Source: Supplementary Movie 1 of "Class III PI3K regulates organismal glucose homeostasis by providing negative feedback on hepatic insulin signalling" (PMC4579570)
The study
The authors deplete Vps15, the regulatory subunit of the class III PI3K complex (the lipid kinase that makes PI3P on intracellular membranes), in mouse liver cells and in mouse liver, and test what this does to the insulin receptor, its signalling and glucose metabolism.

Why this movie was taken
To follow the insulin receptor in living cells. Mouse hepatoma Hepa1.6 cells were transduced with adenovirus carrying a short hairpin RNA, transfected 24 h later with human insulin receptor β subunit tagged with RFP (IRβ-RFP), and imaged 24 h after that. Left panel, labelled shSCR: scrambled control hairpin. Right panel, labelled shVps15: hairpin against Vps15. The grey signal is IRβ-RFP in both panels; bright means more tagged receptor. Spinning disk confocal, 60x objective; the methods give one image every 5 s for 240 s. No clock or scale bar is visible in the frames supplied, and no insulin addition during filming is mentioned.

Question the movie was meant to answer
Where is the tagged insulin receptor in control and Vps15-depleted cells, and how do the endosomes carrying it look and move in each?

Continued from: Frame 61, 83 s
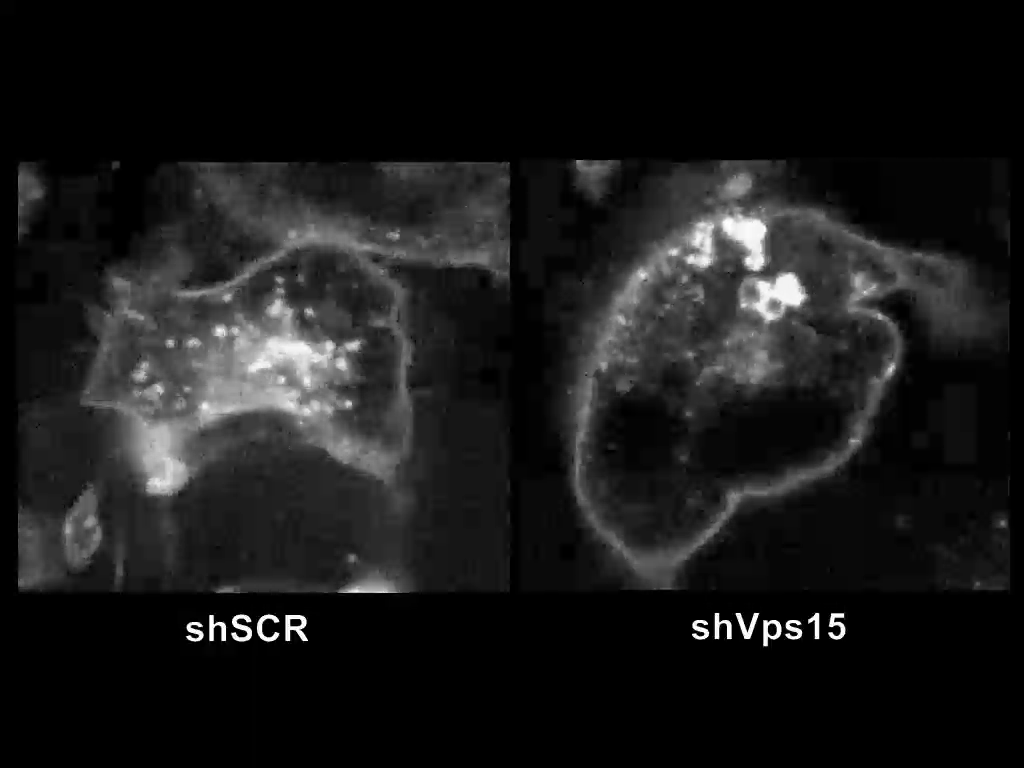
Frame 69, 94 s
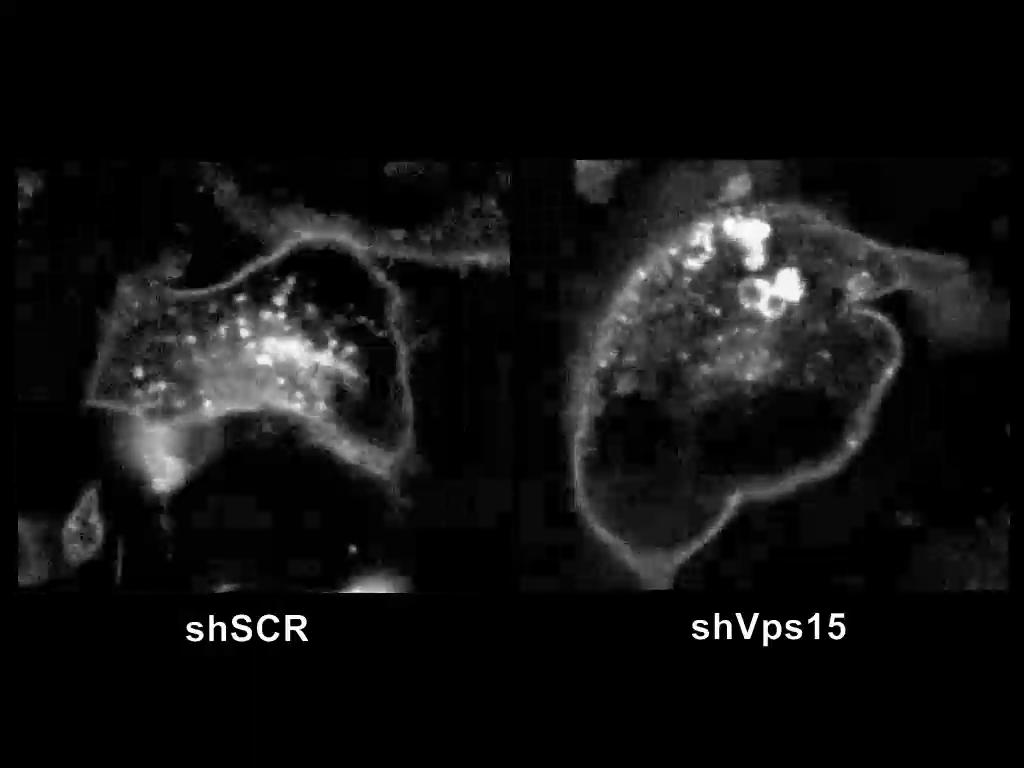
The control cell clears the row of endosomes near its concave margin in two steps: several puncta drop to about two, then the row is gone, while the border of the central pool becomes a tapered band reaching toward the receptor-free zone. Endosomes leaving on microtubules and others gathering along that border would explain this, but focus could contribute and no path connects them. In the last step a beaded line of faint puncta crosses the receptor-free zone to the plasma membrane, probably endosomes strung along a microtubule or a fold of membrane. Pausing remains selective: the pair on the far side holds through the first step before one member fades, and the short column above the pool persists. Within the hollow of the concave margin, the thin sheet of membrane loses about half its signal. Background darkening may contribute, but the sheet fades more than the cell body, so it is probably withdrawing.

The Vps15-depleted cell holds its largest compartments in place, with the adjoining lumens still separate. The small compartments of the outer cluster line up in an open curve around a dark gap rather than forming one closed rim. At the membrane cleft, the cup of receptor becomes a rounded rim around a dimmer centre, nearly as wide as the rimmed compartments of the inner cluster. Enlarged compartments may therefore form near the surface too, although a fold seen end-on remains possible.

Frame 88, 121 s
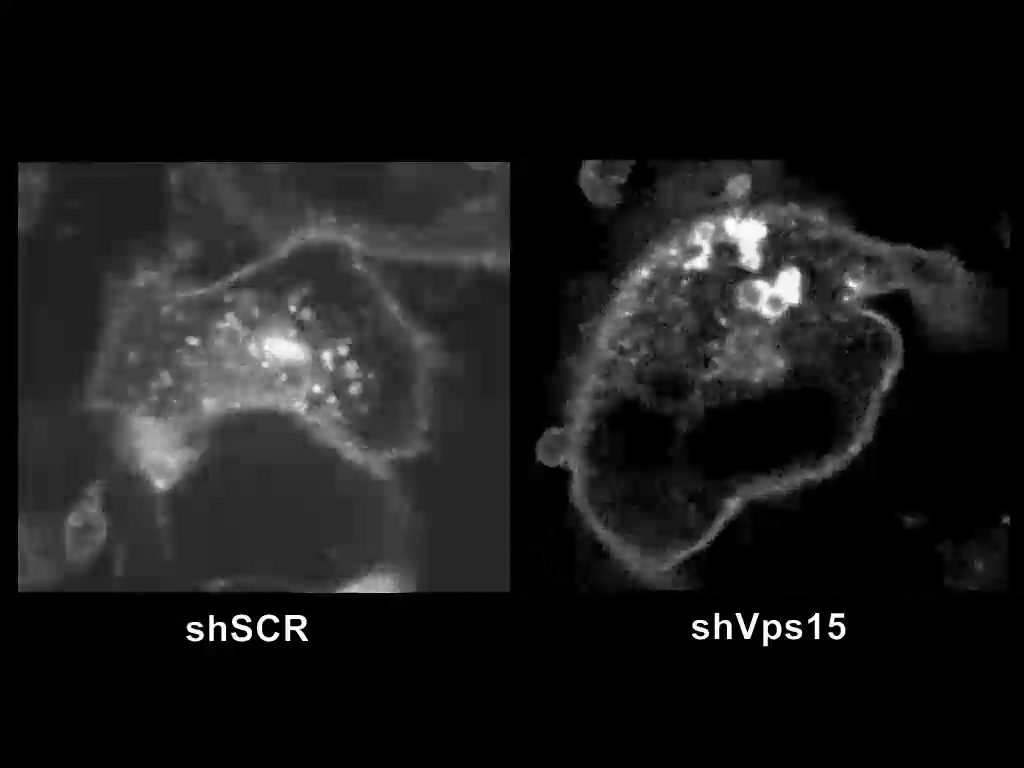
The control cell resolves the tapered band beside its receptor-free zone into a group of separate, round endosomes, which then stays in that area with modest rearrangement through the rest of the interval. The endosomes probably moved there on microtubules and paused, though sharper focus may have separated puncta that were already present. The beaded line across the receptor-free zone disappears, and the central pool becomes more compact around a bright core. Beyond the receptor-free zone, the plasma membrane kinks and then bulges outward over several steps, probably by local protrusion, so this margin is less static than I described. The thin sheet inside the concave margin is no longer resolved. The spindle below the cell gains a dark centre, so its membrane is becoming a hollow ring.

The Vps15-depleted cell gains a small, receptor-rimmed round body on the outside of its plasma membrane within one step, and it persists without retracting. This is probably a bleb, although a neighbouring fragment entering focus is possible; one example cannot be tied to depletion. The largest compartments hold position and the adjoining lumens stay separate. At the cleft, the rounded rim is sharpest at 100 to 104 s, then fades on the side away from the membrane and leaves a bright cap, with a new punctum on the opposite lip of the fold by 121 s. The rim may have tilted, partly collapsed or sent carriers off.

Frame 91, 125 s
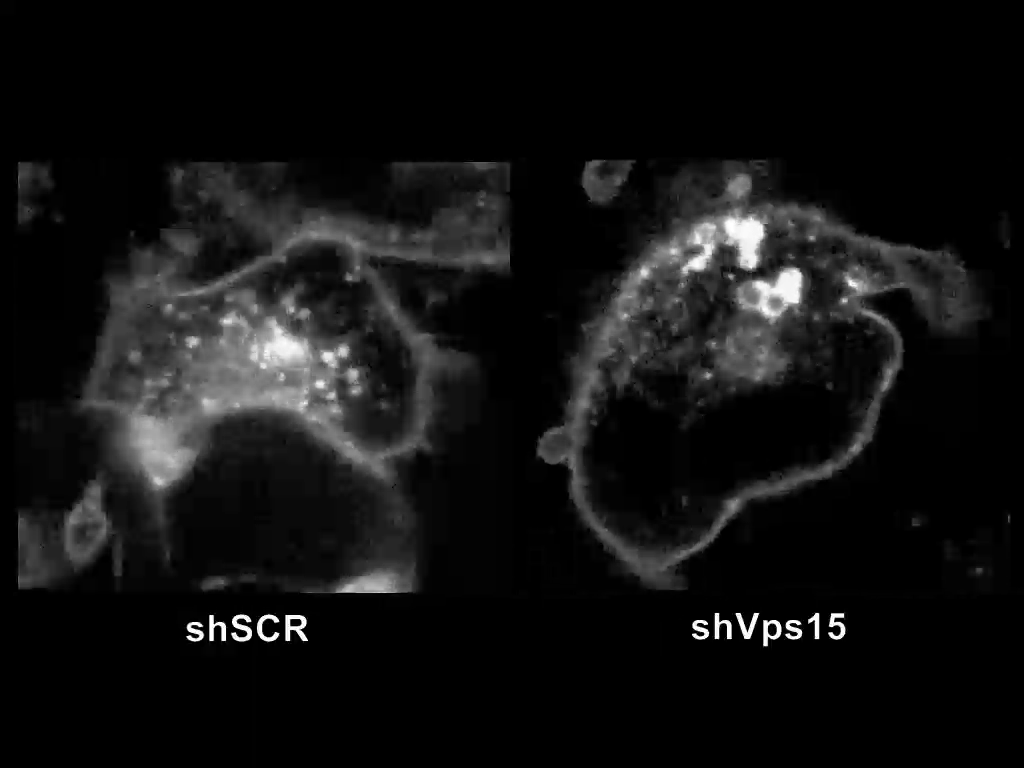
The control cell keeps the group of round endosomes beside its receptor-free zone in nearly the same arrangement across this single imaging step. Several members can be matched with only small shifts, supporting the idea that they have paused there, perhaps tethered or between motor-driven runs. Next to them, the bright core of the central pool changes from a smooth, elongated body to a more irregular clump, probably because closely packed endosomes regroup, although sharper detail could contribute. A faint receptor-bearing sheet now extends outside the bulged margin. It stands out about twice as far above background as before, so it is probably a new thin protrusion rather than an effect of the darker display.

The Vps15-depleted cell still holds its largest compartments in place, with the two inner ones separate. The small compartments at the flank side of the outer cluster stretch into a slanting row beneath a domed, rimmed body. At the membrane cleft, the bright cap becomes more angular without leaving, and the punctum on the opposite lip stays put, so both are probably paused. The probable bleb persists. Haze within the receptor-free area fades with the display change, so it is not evidence of receptor loss.

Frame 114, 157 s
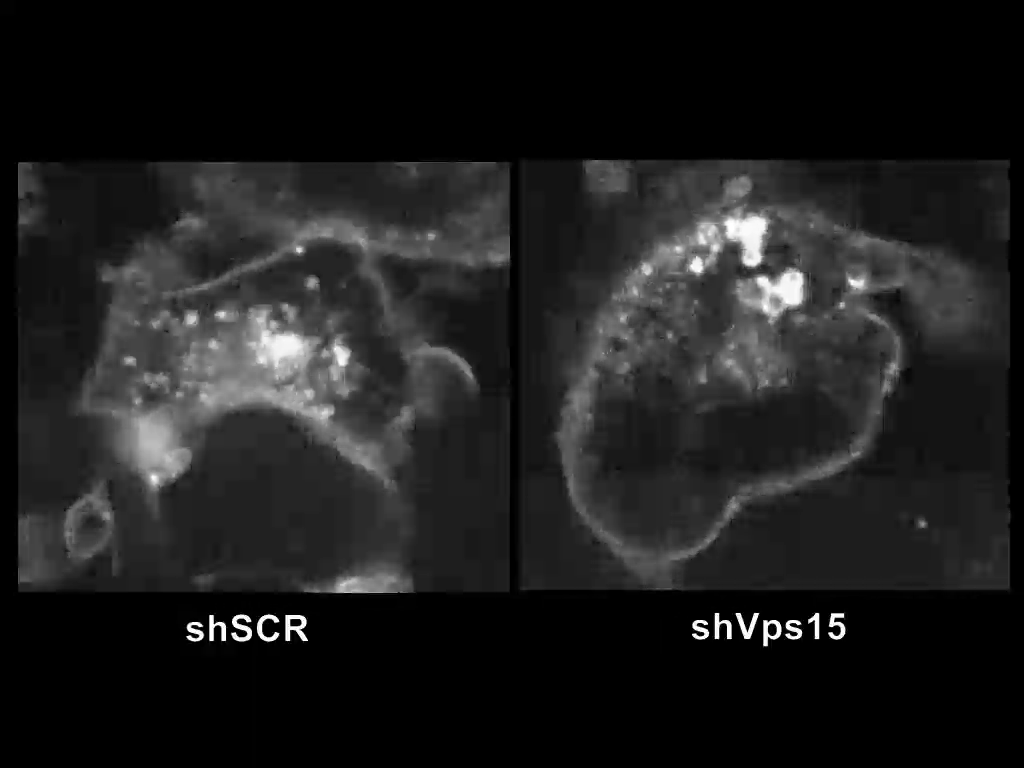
The control cell appears to send receptor-carrying endosomes outward from its central pool. A streak rises from the pool and resolves into puncta; one then appears just under the upper plasma membrane and reaches it over the last steps. This ordered sequence fits outward motor-driven transport, perhaps recycling, although identity is inferred and no membrane fusion is visible. The paused group beside the receptor-free zone spreads into a string and regroups, while a bright endosome nearby stays almost in place. The faint sheet outside the bulged margin behaves as the cell's own protrusion: it enlarges and rounds into a lobe as the old boundary fades, then its interior dims, leaving a curved rim, through ruffling, partial collapse or focus. Below the cell, the hollow ring becomes rounder and its dark interior wider.

The Vps15-depleted cell shrinks its round outgrowth to a nub within about 10 s, then almost loses it. Its lifetime of roughly 40 s fits a bleb, which in other cells inflates in 10 to 30 s and retracts over a minute or two (PMC4632591). The largest compartments stay anchored. In the outer cluster, the slanting row condenses into one bright punctum that lies apart from the domed, rimmed body, which itself holds bright spots. At the cleft, receptor becomes a bright crescent capping a fainter round body, and the punctum on the opposite lip persists.

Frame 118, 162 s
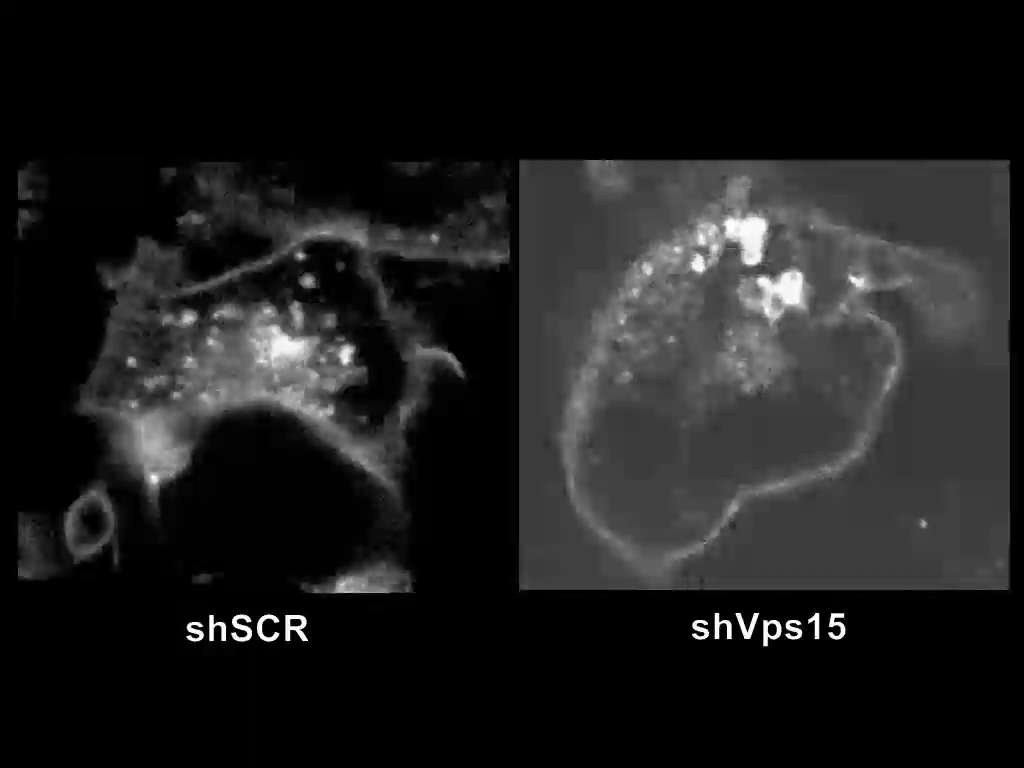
The control cell still has its outlying receptor carrier at the upper plasma membrane, but as a distinct punctum sitting slightly inside the edge rather than merged with it. That favours a carrier tethered or paused at the cortex and weakens my suggestion that it was completing recycling. A second endosome deeper in the receptor-free zone barely moves, and a fainter one becomes distinct near the edge, by arrival or because the darker background reveals it. The curved rim beyond the bulged margin shortens to a small hook within this one imaging step, so the protrusion is probably retracting or folding back, as ruffles do when their actin support is lost, although tilting out of focus remains possible.

The Vps15-depleted cell keeps both swollen clusters anchored, with a receptor rim still enclosing a dark lumen in the inner one. At the membrane cleft, the crescent flattens to a compact spot beside a thin line, perhaps a carrier group seen against a membrane fold. The raised background hides weak signal, so fading haze is not receptor loss.

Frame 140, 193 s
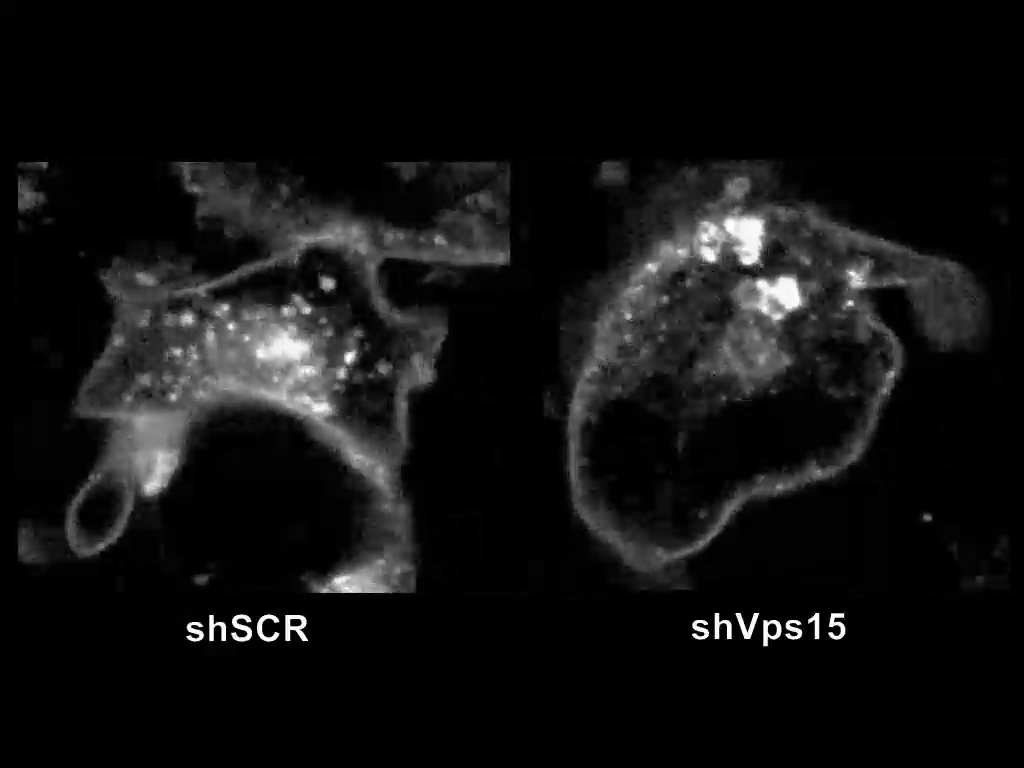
The control cell reshapes its surface while its endosomes keep moving. The hook beyond the bulged margin folds into the plasma membrane within about 10 s, supporting retraction or fold-back, but the same margin then spreads into a new angular protrusion, as cycles of ruffling would produce. Below the cell, the receptor-lined ring more than triples its dark area between 162 and about 187 s, when it comes to touch the cell's lower lobe, and then stops growing. Because it began as a thickening on a thin rod, it is probably membrane inflating along a tether, as a slow bleb or vesicle would, although a tilting fold could look similar. Under the upper membrane, several endosomes gather briefly, then thin out to one bright punctum. The earlier cortical carrier is no longer distinct, but I see no path or fusion that would show recycling.

The Vps15-depleted cell keeps its largest compartments anchored, including the rimmed inner one, for more than three minutes now. In the outer cluster, the separate bright punctum moves up to the domed, rimmed body and by 193 s touches it, so a receptor-rich compartment can still travel over a short distance. At the cleft, the compact spot breaks into a short row of puncta, so local carrier rearrangement continues. Small puncta near the opposite margin become less distinct, partly through display contrast.

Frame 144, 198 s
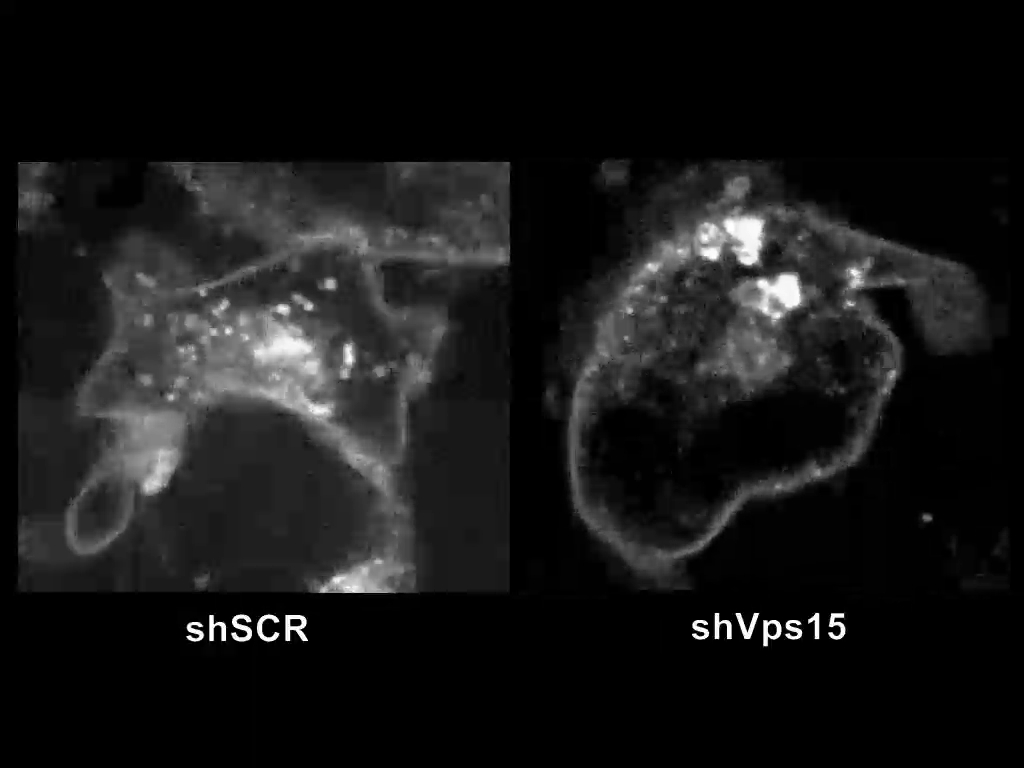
The control cell regroups some receptor-carrying endosomes while leaving others paused, all within one imaging step. In the receptor-free zone, the loose string beside the central pool gives way to a short upright bar with a punctum at its lower end. This is probably endosomes lining up along a microtubule or touching, though tubulation or a focus change could look the same, and fusion cannot be resolved. The short pair above the pool and the punctum under the upper membrane stay almost in place, so pausing remains selective. The receptor-lined ring below the cell keeps its size, so its expansion has at least paused, as a bleb does when it stops growing. The raised background accounts for its greyer interior, so receptor has not entered it.

The Vps15-depleted cell keeps both swollen clusters anchored, and a receptor rim around a dark lumen is again clear in the inner one. The puncta at the membrane cleft shift only slightly, so most receptor there stays local.

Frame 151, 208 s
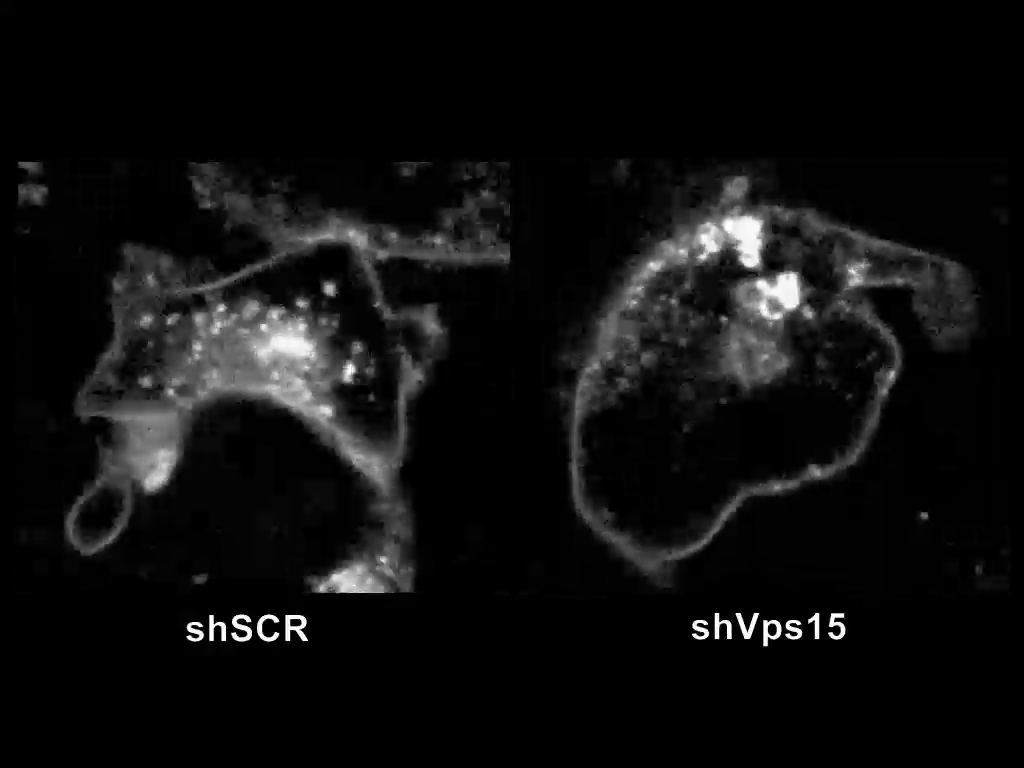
The control cell separates the bright bar beside its central pool into an oblique chain of round endosomes, two of which then draw close or overlap again. This favours neighbouring endosomes lined up, perhaps on a microtubule, over the tubulation or fusion I considered before. The short pair above the pool gives way to several puncta around its upper side, yet the punctum under the upper membrane barely moves, so paused and mobile endosomes still coexist. The plasma membrane next to the angular protrusion straightens, while the protrusion becomes a smaller lobe with a dim centre, probably through further ruffling or folding. The receptor-lined ring below the cell does not resume growth. Darker background sharpens some puncta without indicating receptor loss.

The Vps15-depleted cell keeps its largest compartments anchored, and a receptor rim encloses a clearer dark lumen in the inner one. In the outer cluster, the bright punctum now runs into the domed, rimmed body as one bright mass. They may be pressed together or fusing, and overlap at this resolution cannot tell these apart. A small punctum becomes distinct beside the inner cluster, by arrival, focus or contrast. Receptor at the membrane cleft dims but remains there, while the punctum on the opposite lip, present for more than a minute, fades from view.

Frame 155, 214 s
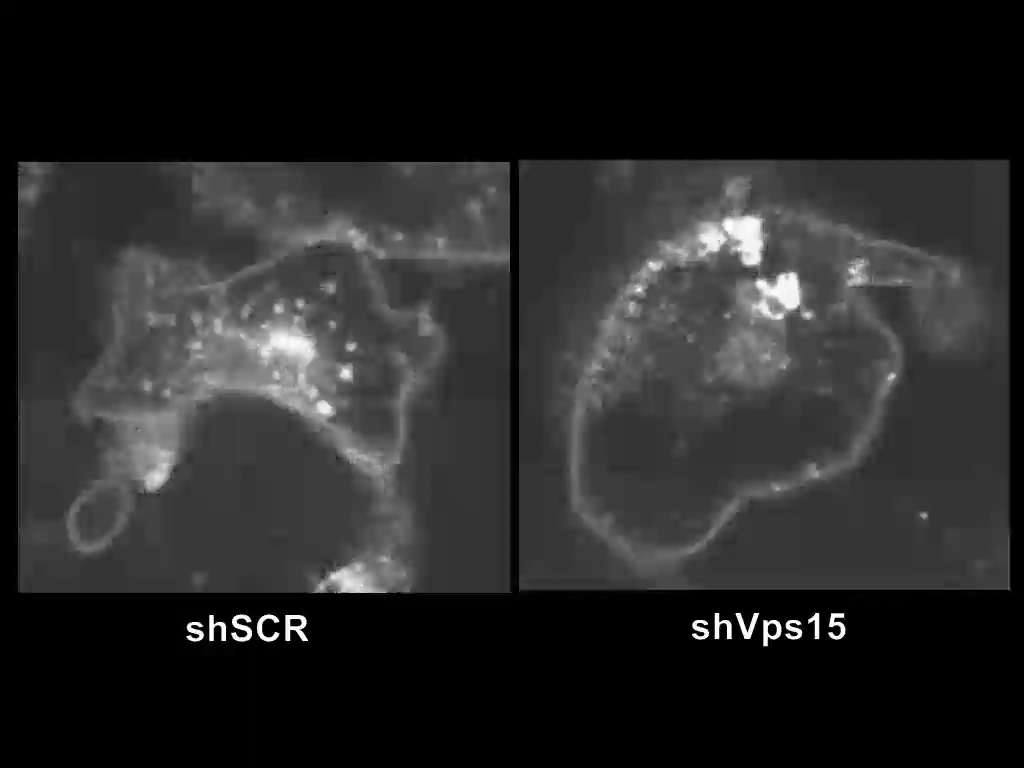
The control cell separates the two endosomes that had drawn together beside its central pool, leaving two distinct puncta with a clear gap. They were therefore probably touching or overlapping rather than fusing. At the concave margin, a dim spot gives way to a bright, compact punctum, perhaps an endosome arriving or entering focus. The punctum under the upper membrane dims but stays in place. Beyond the receptor-free zone, the straightened membrane partly fades and the lobe's outer rim becomes continuous with the cell edge, supporting a protrusion of this cell over a separate neighbour. The dark interior of the ring below is now little more than half its greatest area, so the ring has begun to shrink.

The Vps15-depleted cell keeps its largest compartments anchored, with a dark lumen still enclosed in the inner one. The small punctum beside that cluster persists, favouring a paused carrier over one passing through focus. A row of puncta becomes distinct along the opposite margin, by movement or focus, while receptor remains at the cleft. The greyer background reflects display, not receptor release.

